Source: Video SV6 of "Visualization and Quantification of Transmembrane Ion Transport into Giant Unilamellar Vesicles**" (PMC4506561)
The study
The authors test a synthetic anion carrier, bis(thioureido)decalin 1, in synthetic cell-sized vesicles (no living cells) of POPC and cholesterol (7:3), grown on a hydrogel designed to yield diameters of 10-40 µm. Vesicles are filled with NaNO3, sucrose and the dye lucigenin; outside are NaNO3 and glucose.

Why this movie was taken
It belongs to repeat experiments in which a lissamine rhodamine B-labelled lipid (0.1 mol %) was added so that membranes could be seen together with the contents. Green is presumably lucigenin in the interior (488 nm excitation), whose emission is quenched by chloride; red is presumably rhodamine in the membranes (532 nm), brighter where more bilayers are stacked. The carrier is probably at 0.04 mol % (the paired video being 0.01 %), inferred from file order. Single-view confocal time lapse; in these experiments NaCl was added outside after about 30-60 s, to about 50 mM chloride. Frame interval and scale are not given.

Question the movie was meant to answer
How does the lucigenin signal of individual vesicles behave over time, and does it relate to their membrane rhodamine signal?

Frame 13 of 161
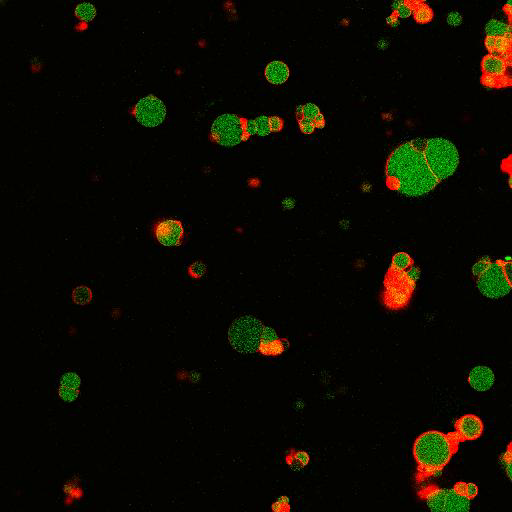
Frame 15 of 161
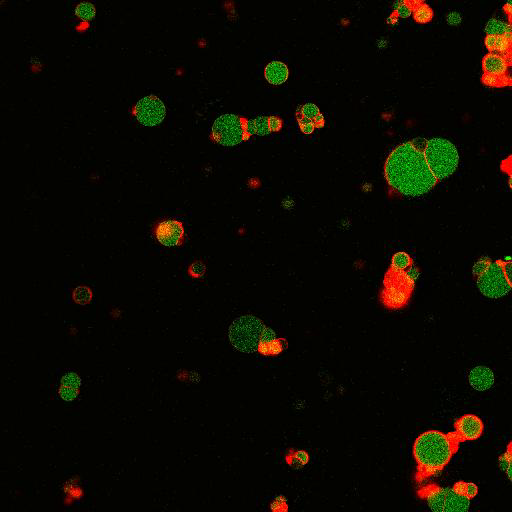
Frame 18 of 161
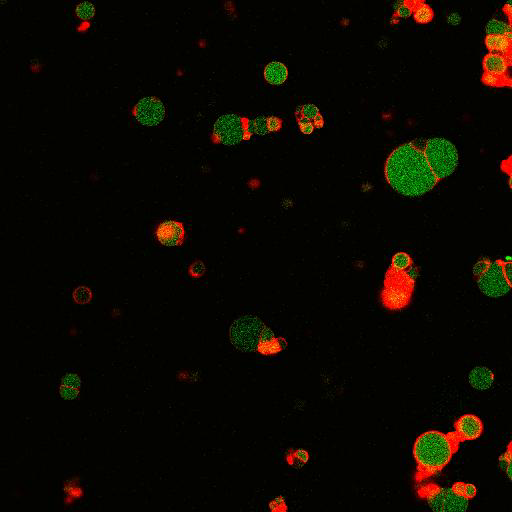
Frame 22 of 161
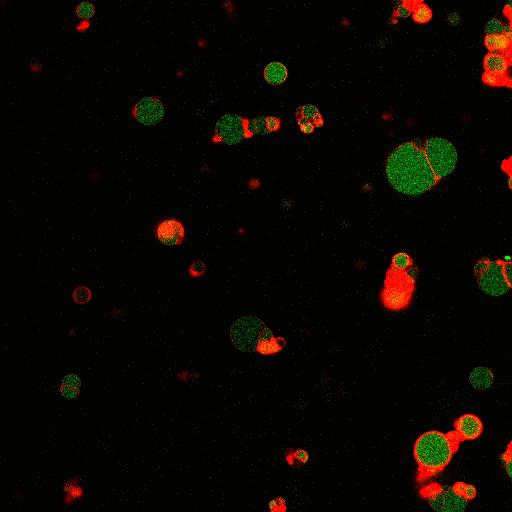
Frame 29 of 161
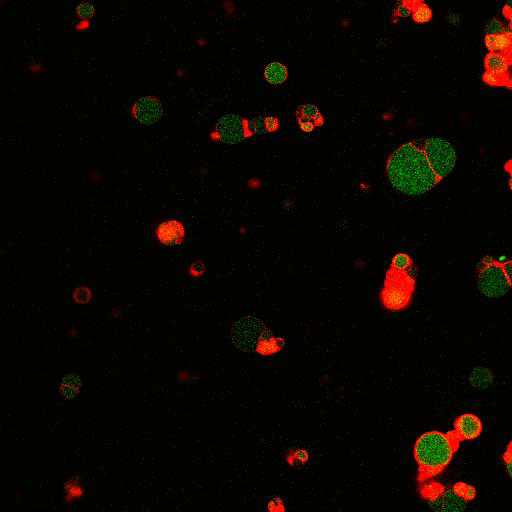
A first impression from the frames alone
Two joined lumens of different size dim late and in step. Seen and measured in the notes: both stay nearly unquenched while the others dim, the larger starts only near frame 27, and both decline similarly to about half. Established: if each outer membrane set the rate alone, the smaller lumen, with more membrane per volume, should quench faster, as in the largest pair. Inference: a shared multilamellar coat or extra bilayers on the smaller vesicle may set a common pace, and the lag before dimming suggests chloride filling inter-bilayer spaces in series. Rhodamine bleed-through or out-of-focus light could add a constant signal to the small lumen and mimic matched traces.

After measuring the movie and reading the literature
Two thick-walled vesicles dim slowly, not in step
Two joined vesicles with unusually thick membrane walls take up chloride late and slowly, as the paper already reports for multilayered vesicles; their similar pace is only approximate, and why it is similar remains untested.

A chloride carrier lets chloride into these synthetic vesicles, where it quenches a green dye; red marks membrane. The reader saw two joined, thick-rimmed lumens of unequal size dimming late and together. It is one pair in one movie, and no control with rhodamine but without carrier or salt exists, so the cause of any shared pace is untested.

Late and slow is real. Thin-rimmed vesicles reach half brightness by frames 18-34; the two lumens at frames 150 and 156. Green is not clipped, and rhodamine leakage is at most 3-4 units.

"In step" does not hold closely. The small lumen is slower: 0.69 against 0.62 at frames 81-100 and 0.54 against 0.50 at the end; its inverse-signal slope is about 0.7 of the large one's. Half-times do overlap, 127-140 against 122-146 frames, although three of nine small-lumen measurements never reach half. The large lumen starts near frame 21, not 27. Both outlines shrink, and correcting for volume moves that start to about frame 15, so the lag is not purely chloride filling spaces between bilayers.

Bright rims go with slow dimming. In sd6, 4 bright-rimmed vesicles of 9 are the 4 slowest; here 3 lumens with bright complete rims are the 3 slowest of 11, while one bright flank on the largest pair goes against it. Whether the smaller lumen's extra bilayers offset its size is less sure. Its wall is wider, which points that way. A first count, assuming half-time grows as layers times radius, agreed for 3 of 5 test lumens. A second, using time to 75 %, did not: timing gave 4.9 layers for the large lumen against 12.7 from red, and size-normalised time no longer followed rim red significantly (0.43, p 0.18, n = 11), though it did in sd6 (0.70, p 0.036, n = 9). I withdraw the quantitative version. A shared coat is not excluded.

The paper already holds the core result. Figures 4 and S12 tie bright membranes to slow quenching, with one trace flat for about 200 s. Figures S5 and S6 show single late, slow vesicles at 0.04 % carrier. Half-life growing with diameter and osmotic shrinkage are in its supplement. Later work discards such vesicles by membrane brightness. What remains is a description of one joined pair. The finding is largely ordinary.

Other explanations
1. A shared multilamellar coat sets one pace (about 15 %). For: a bright red mass bridges the lumens. Against: paces differ and each lumen has its own complete rim. Not excluded.
2. Chance: two independent multilamellar vesicles with similar rates (not separable from the best explanation with n = 1 pair).
3. Bleed-through or out-of-focus light as main cause (about 3 %). Against: 3-4 units at most; subtraction up to 0.15 keeps the slow decline.
4. Photobleaching (about 3 %). Not directly tested here. Against: the paper's no-NaCl control loses under 7 % in 20 min; sd6 vesicle A ends at 0.99 after 293 frames.
5. Osmotic shrinkage alone makes the lag (about 4 % alone; likely a part of it). It cannot explain the slow decline.
6. Detector saturation: rejected.

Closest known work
Nearest: PMC4506561 (source, opened). Same: slow, delayed quenching in rhodamine-bright vesicles, at 0.01 % with rhodamine and at 0.04 % without. Left as new: only the description of one joined thick-rimmed pair of unequal size with roughly similar half-times. PMC9620405 (passages opened): K+ transport in giant vesicles; removes vesicles of higher membrane fluorescence as multilamellar; no joined pairs. PMC12686261 (review, passages opened): cites the source; the passages read describe no lag or joined lumens. PMC9279353: opened, no match for lamellarity. Searches returned nothing on joined multilamellar lumens, judged by titles and openings.

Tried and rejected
Layers-times-radius as a quantitative law: 3 of 5 test lumens agree by half-time, fails numerically by time to 75 %; withdrawn as a claim. Green clipping. Bleed-through subtraction 0 to 0.15. Moving and resizing the small disc. Being joined does not equalise pace by itself: sd6 pairs have half-brightness frames 68 versus 38 and 168 versus 62. Discarded: red-edge tracking during defocus; coordinates in a check read without removing the caption strip (other vesicles only); the 'blob top' row of a check, which holds no green.

